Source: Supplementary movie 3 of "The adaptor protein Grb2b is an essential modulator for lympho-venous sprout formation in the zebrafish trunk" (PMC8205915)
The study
The authors study zebrafish embryos mutant for grb2b, which encodes an adaptor protein that can act downstream of receptor tyrosine kinases, and ask what it does in the developing veins and lymphatics of the trunk. In normal embryos, cells leaving the posterior cardinal vein (PCV) either contribute to intersegmental veins or become lymphatic precursors at the horizontal myoseptum.

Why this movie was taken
It is one of a set of overnight time-lapses comparing wild-type and mutant embryos; this one is a grb2b mu404 mutant (2 bp deletion, predicted early stop). Green is flt4:mCitrine, marking venous and lymphatic endothelial cells; red is flt1:tdTomato, marking arterial endothelial cells. Single panel, trunk region, with the PCV and intersegmental vessels in the field. The paper gives the imaging window for the set as about 30 to 48 h post-fertilization; 43 frames, exact frame interval not given, no clock or scale bar seen in the frames checked.

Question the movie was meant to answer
How do the endothelial cells of the PCV behave over this period in a grb2b mutant, and does anything change in the intersegmental vessels?

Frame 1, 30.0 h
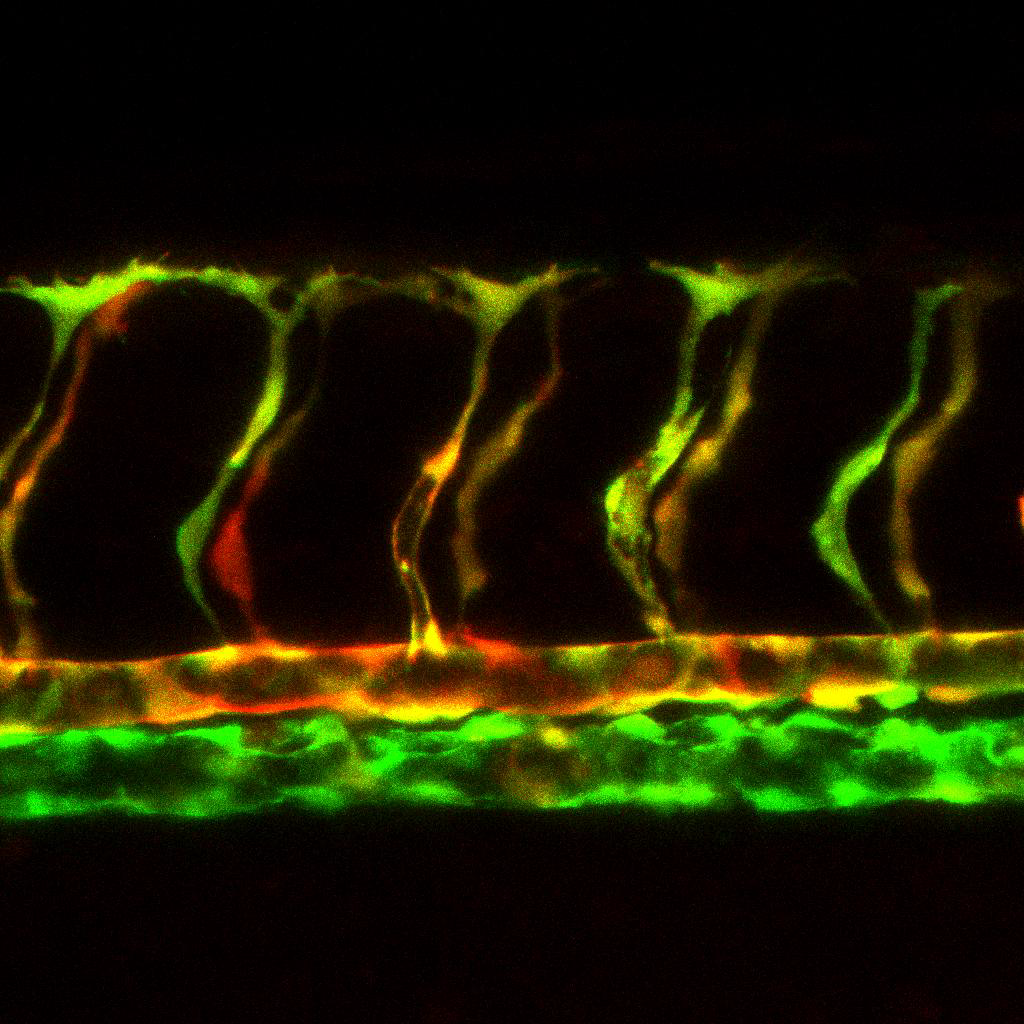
The trunk circulation has built its arterial scaffold and is about to begin its venous and lymphatic phase. The dorsal aorta, rich in flt1:tdTomato, lies directly above the posterior cardinal vein (PCV), whose endothelium is strongly flt4:mCitrine positive. Paired left and right intersegmental vessels (ISVs) rise from the aorta. At their tops, branching cells with fine protrusions are joining into the dorsal longitudinal anastomotic vessel, linked in some segments and still gapped in others. One ISV has two walls around a clear lumen, while several neighbours look thin and probably are not yet open.

Many ISVs carry mCitrine although they come from the aorta. In other work, flt4 reporters are active in primary sprouts, so this signal alone does not mark a vein.

Normally, Vegfc acting through the receptor Flt4 drives a second wave of sprouts from the PCV. Some connect to ISVs and turn them into veins; others settle at the horizontal myoseptum as lymphatic precursors. Grb2b could couple such a receptor to Ras–Erk signalling, so the mutant tests whether PCV cells can leave and remodel their targets.

For now, flt4-high cells bulge along the dorsal PCV, but none has clearly climbed past the aorta. Primary sprouting has evidently proceeded in this mutant.

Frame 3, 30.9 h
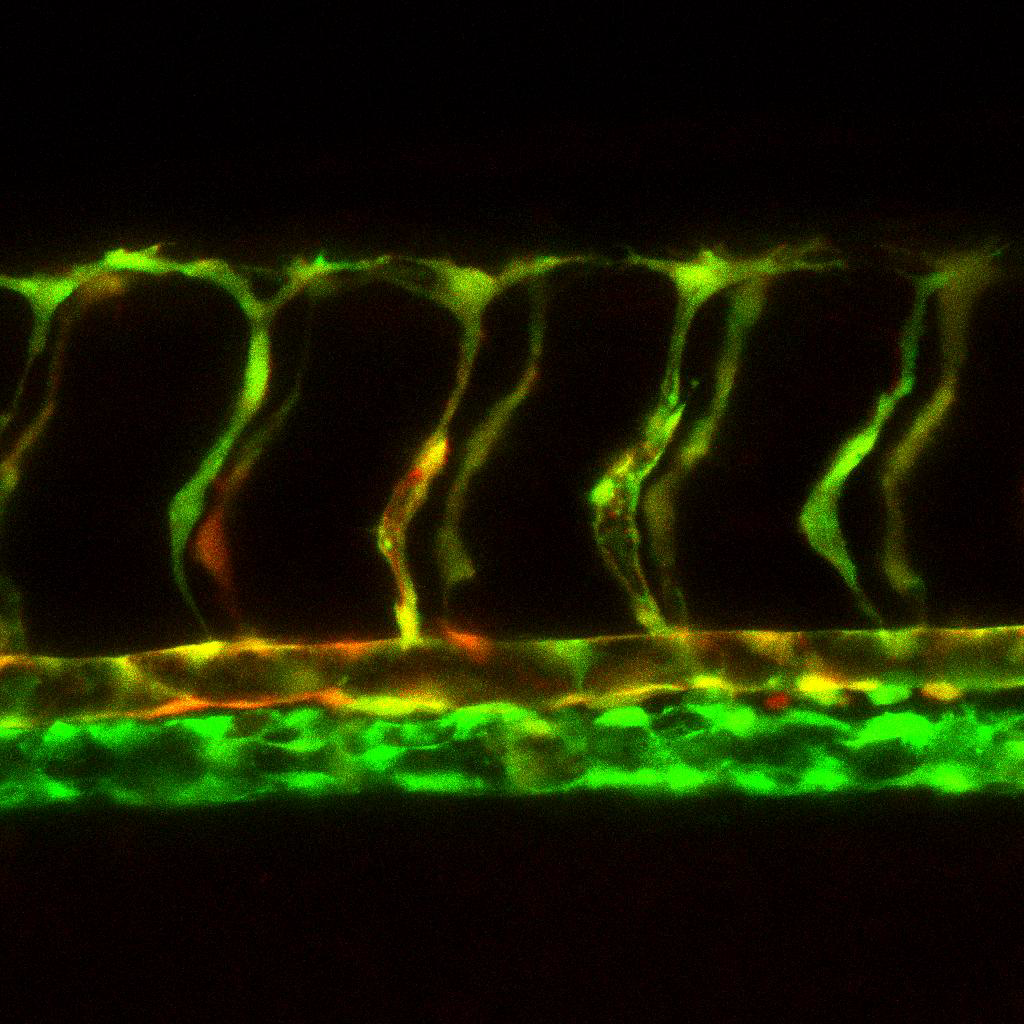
The primary sprouts are still being shaped into tubes, while the vein has not yet visibly sent out its second wave. At the roof of the trunk, ISV tip cells keep extending fine protrusions toward their neighbours, and the remaining gaps in the dorsal anastomosis are narrowing. In one ISV, the walls above the aorta now separate around a clearer space, which suggests lumen expansion. The ISV that was clearly open earlier has narrowed, so these young lumens are probably unstable, perhaps because flow and pressure are not yet steady.

Along the dorsal PCV, flt4-high cells change shape and press against the aortic floor, but none rises past the aorta into an ISV. This early, that cannot be called a mutant defect. A small flt1:tdTomato-rich body now lies between aorta and vein; it could be a cell leaving the aortic floor or a fragment.

tdTomato dims in nearly all vessels together, so bleaching is likelier than loss of arterial identity.

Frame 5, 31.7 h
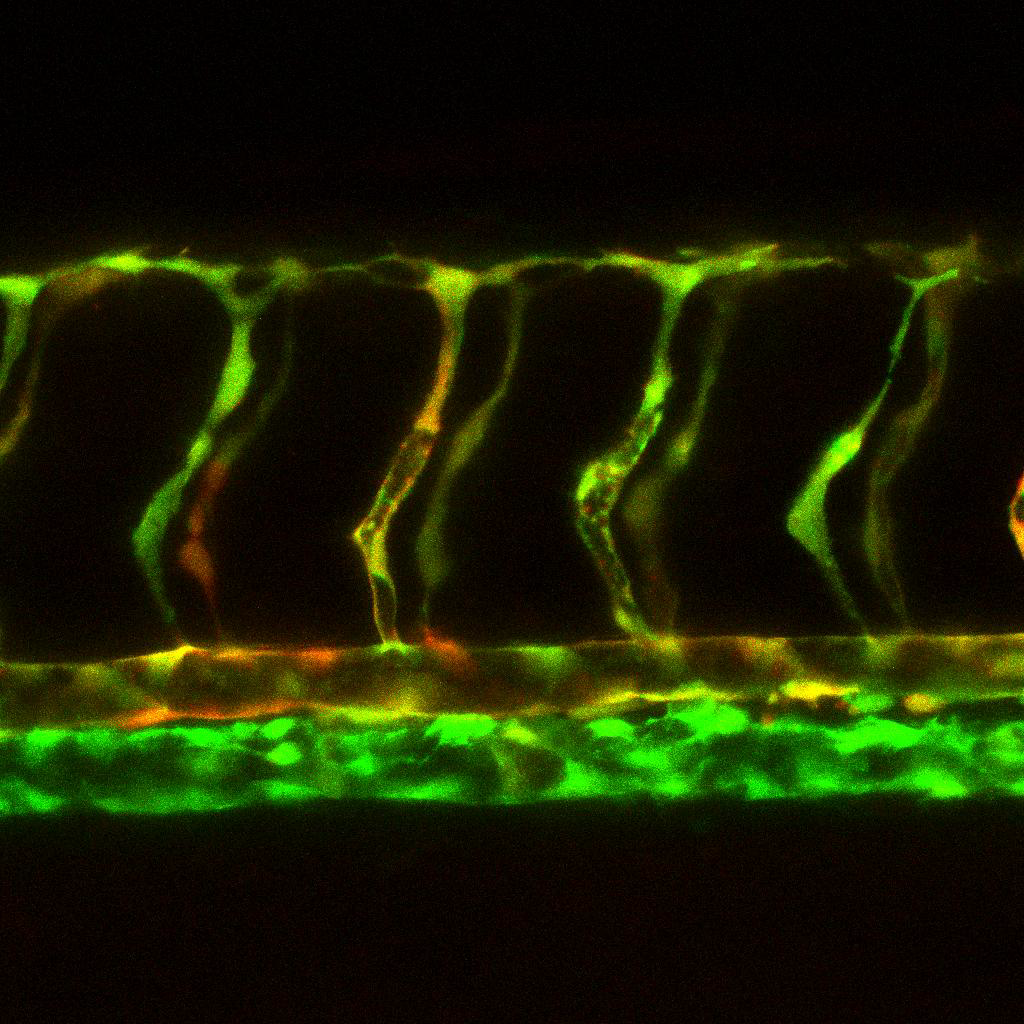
The intersegmental sprouts are hollowing in separate stretches, in no fixed order from the aorta upward. The ISV that was open at the start and had then narrowed now reopens: a cavity returns above its bend first, by 31.3 h, then a second clear space appears at its base, with thin walls meeting the aortic roof. A thicker stretch at the bend, perhaps a nucleus, lies between them, and the dorsal stalk still looks solid, so a continuous passage is unproven. In other work, blood pressure pushes the apical membrane into such sprouts as inverse blebs that retract and re-form (reviewed in PMC7603353); that could explain a lumen that comes and goes, although flow is not visible here. The bright specks along the walls may be vesicles from membrane remodelling. A neighbouring ISV stays slender near its base while its speckled, hollow-looking stretch persists higher up.

Flt4-high cells regroup along the PCV roof and bulge up to the aortic floor, but none reaches an ISV, so no venous remodelling has begun. The tdTomato-rich body between the vessels broke into specks and nearly vanished, favouring debris over a cell leaving the aorta.

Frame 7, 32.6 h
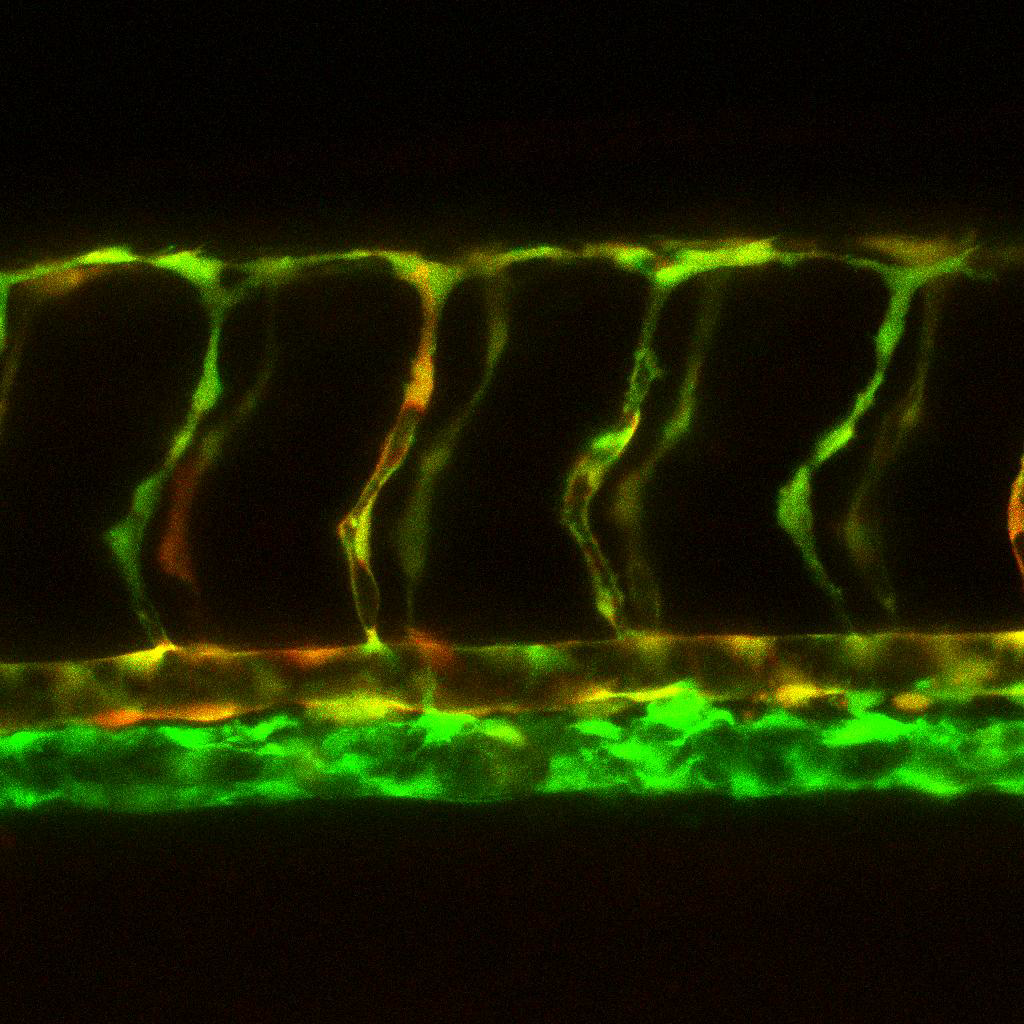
The vein appears to be starting its second wave of sprouting in this mutant. A flt4-high cell on the PCV roof sends a thin mCitrine-positive process up across the side of the aorta, toward the arterial-rich base of one of the fainter ISVs. The process was absent at 31.7 h, appeared within one frame and has persisted, so it is probably a tip-cell extension responding to Vegfc. The cell body remains on the PCV, and no connection to the ISV is visible. Some capacity to sprout therefore seems to survive without normal Grb2b; whether cells can follow through is still open.

Above, arterial assembly continues. A fine bridge now spans the last obvious gap in the dorsal anastomosis, and the ISV beside it thickens along its threadlike dorsal stalk, probably as cytoplasm or a cell moves upward. The speckled ISV shows hollow-looking space farther dorsally. Its neighbour keeps its basal cavity, but the mid-stalk cavity narrows, so these lumens are still unstable.

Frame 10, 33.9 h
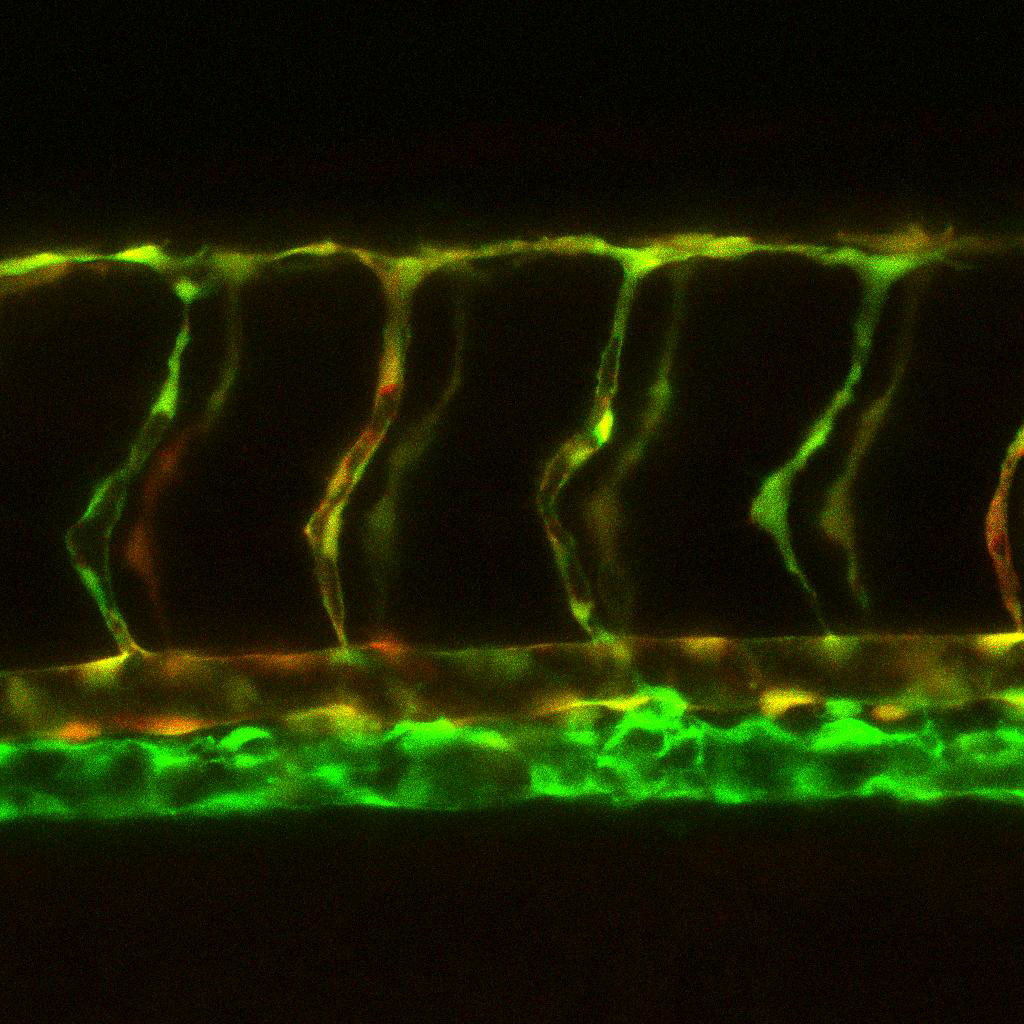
Lumen formation takes a large step in one arterial sprout, while the vein's first attempt at sprouting falters. The ISV that was previously nearly solid hollows first at its bend. By 33.4 h thin walls enclose a broad space reaching toward the aorta, and the cavity has since extended dorsally to a bulky, probably nucleus-containing stretch. Such rapid ballooning suits blood pressure entering from the aorta. Above that stretch the stalk is still thin and pinched below the dorsal vessel, so through-flow is unlikely. The speckled ISV's dorsal hollow now has smoother walls, yet another ISV stays solid.

The flt4-high process crossing the aorta looked fuller at 33.0 h, then faded; now it is barely traceable and its cell lies flatter on the PCV. It probably retracted, although movement out of focus could contribute. One retraction cannot show a Grb2b requirement, since normal tip cells also probe and withdraw. Farther along, PCV cells rearrange into an arched, mesh-like bulge, with faint mCitrine signal above it toward an ISV base: possibly a second attempt, not a connection.

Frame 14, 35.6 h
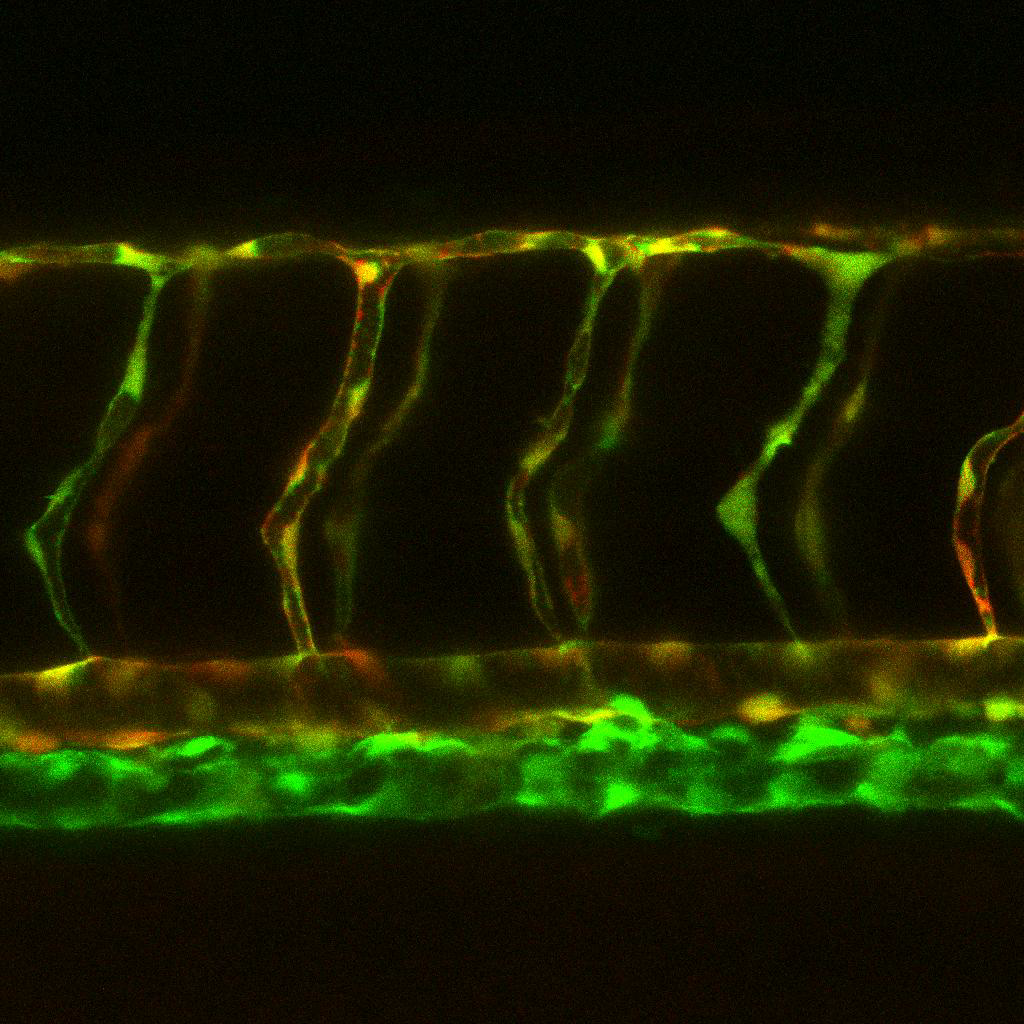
The arterial network is hollowing into a more connected plumbing system, partly by moving cells out of the way. The ISV whose basal cavity had come and gone now has paired walls from aorta to roof, its dorsal part clearing last, between 34.3 and 35.6 h. In the speckled ISV beside it, a bulky mCitrine-rich cell body travels dorsally: it sits just above the bend at 33.9 h, is halfway up the stalk by 34.7 h and has merged into the roof by 35.6 h, leaving a hollow stretch behind. The stalk therefore looked briefly solid because a cell was passing, and its reopening need not be a burst of pressure. In other work, upward cell movement within ISVs is part of how they acquire their fate (PMC6737902). Clear space also appears along the dorsal anastomosis, so lumens are probably joining across segments, though flow itself is not visible. The sprout once pinched below the roof now joins it through a thicker stalk. One ISV stays solid, with a bulky cell at its bend and small ruffles above.

PCV cells in the arched bulge draw in their mesh of processes and compact against the aortic floor. A faint strand still spans from there toward an ISV base, but it has not clearly thickened and carries tdTomato as well as mCitrine, so it is probably an aortic cell. No PCV cell body has left.

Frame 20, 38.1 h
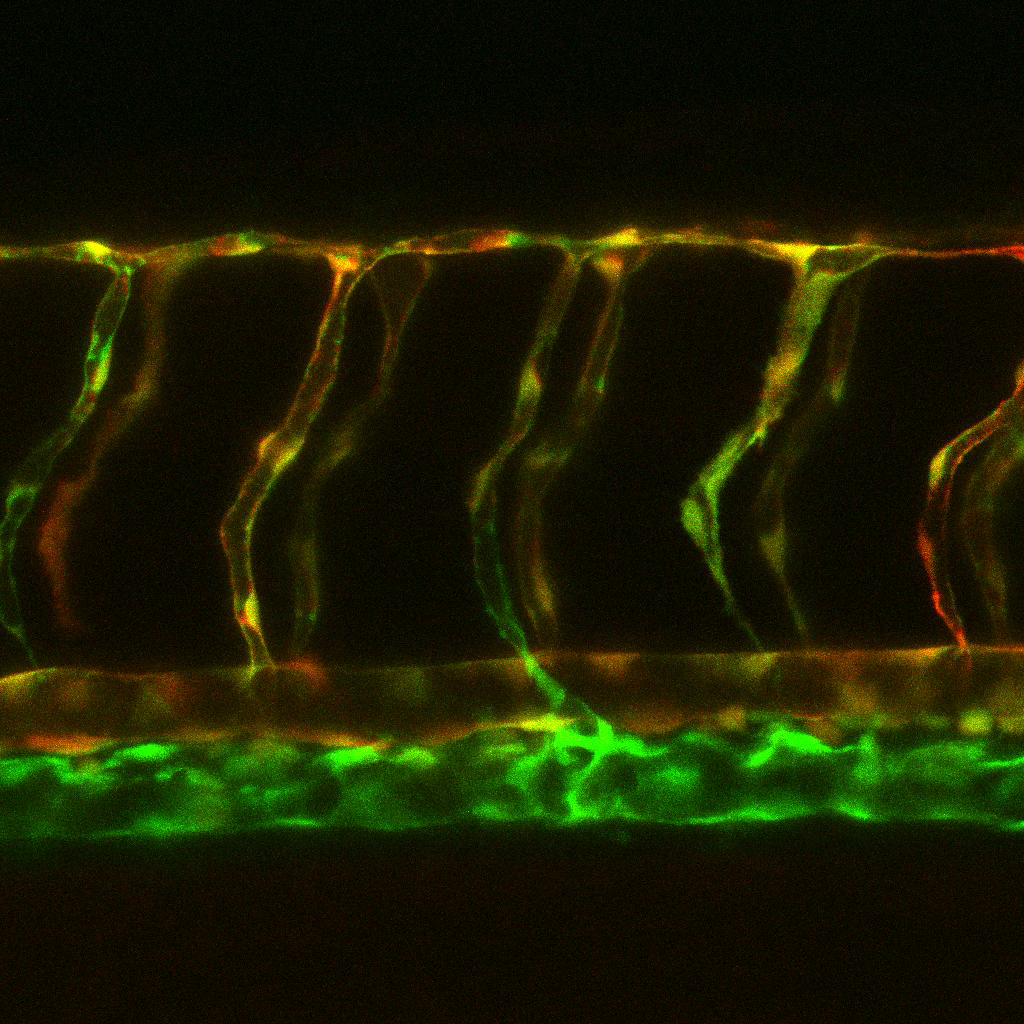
A secondary sprout from the PCV has now reached an ISV, so this mutant can launch venous remodelling. From the arched bulge, a flt4-high process pushes up over the aorta at 36.4 h, meets the ISV base by about 37.3 h and has since thickened into a continuous mCitrine-rich link. The faint strand seen earlier along this route dims abruptly at 36.0 h, before the tip rises, so the link is a new venous sprout and not that strand thickening. The sprout's root spreads into branches, one crossing the vein toward its floor, probably as cells stretch and reorganise to feed it. The ISV's lower walls also look richer in mCitrine, perhaps from venous cells moving in. No open lumen through the link or loss of the aortic connection is evident, so the ISV is not yet shown to be a vein.

The formerly solid ISV inflates at its bend by 36.0 h, collapses by 37.3 h, then partly reopens. Its base stays threadlike while its dorsal end hollows, so pressure probably arrives through the dorsal anastomosis.

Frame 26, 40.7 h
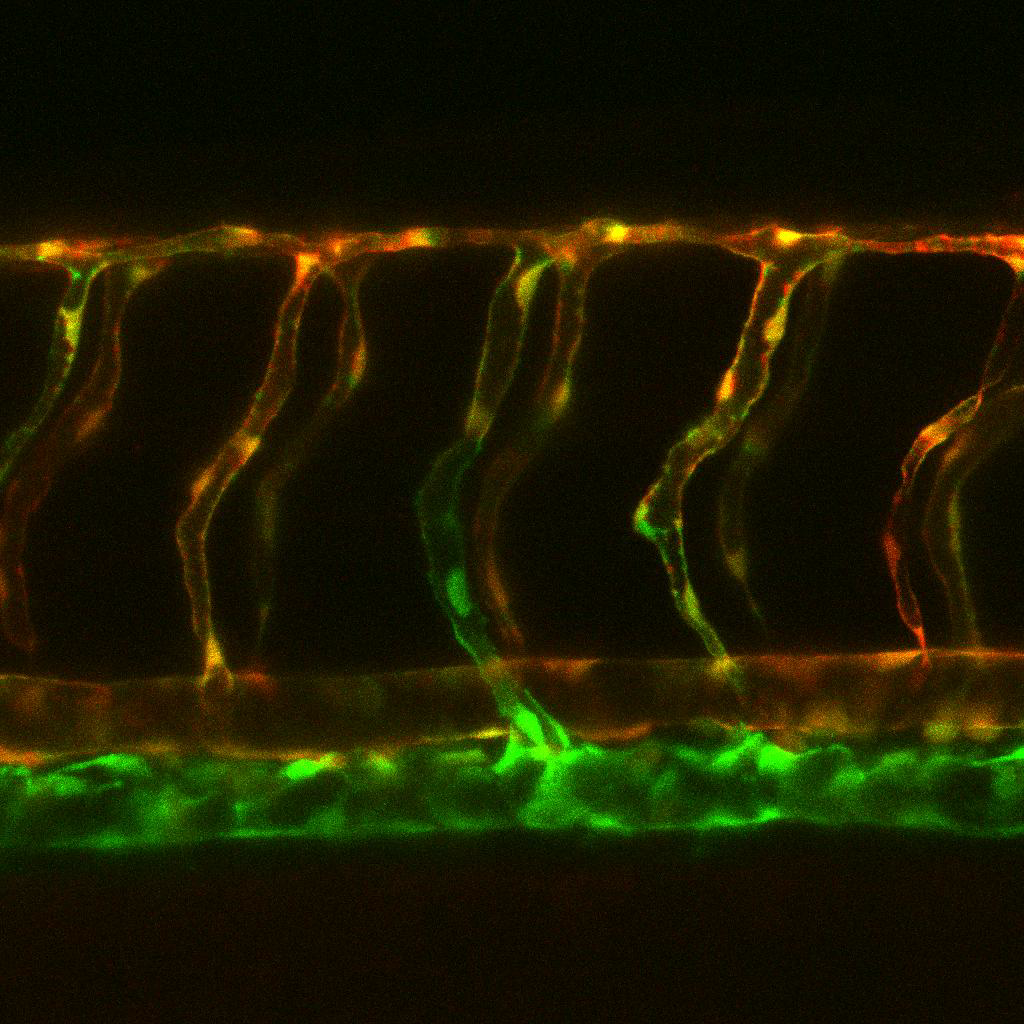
Venous cells are now entering the ISV through the mutant's secondary sprout, which matures from a cellular bridge into what looks like a venous root. A flt4-high body lies where the link crosses the aortic roof at 38.6–39.0 h, and by 39.4 h mCitrine-rich cytoplasm has spread into the ISV above it. A compact flt4-high body then appears just above the aorta at 39.9 h and climbs to the middle of the lower half by 40.7 h, behind a fainter one higher up. This advance from the PCV side supports immigration over resident cells raising flt4; lineage tracing in other embryos shows the same replacement in venous ISVs (PMC6294260). The lower half of the ISV has widened and carries little tdTomato. Meanwhile the link broadens from 39.4 h and its branches gather into a funnel. By 40.7 h a narrow dark gap separates mCitrine-rich strands within it: perhaps an opening lumen, or just space between cells. Loss of the aortic connection still cannot be seen.

The neighbouring ISV that was slow to open hollows abruptly at and below its bend by 38.6 h, while its base is still a thread; the base widens onto the aorta by 39.0–39.9 h. This order supports inflation from the dorsal side. Beneath it, flt4-high PCV cells keep bulging, with no clear sprout.

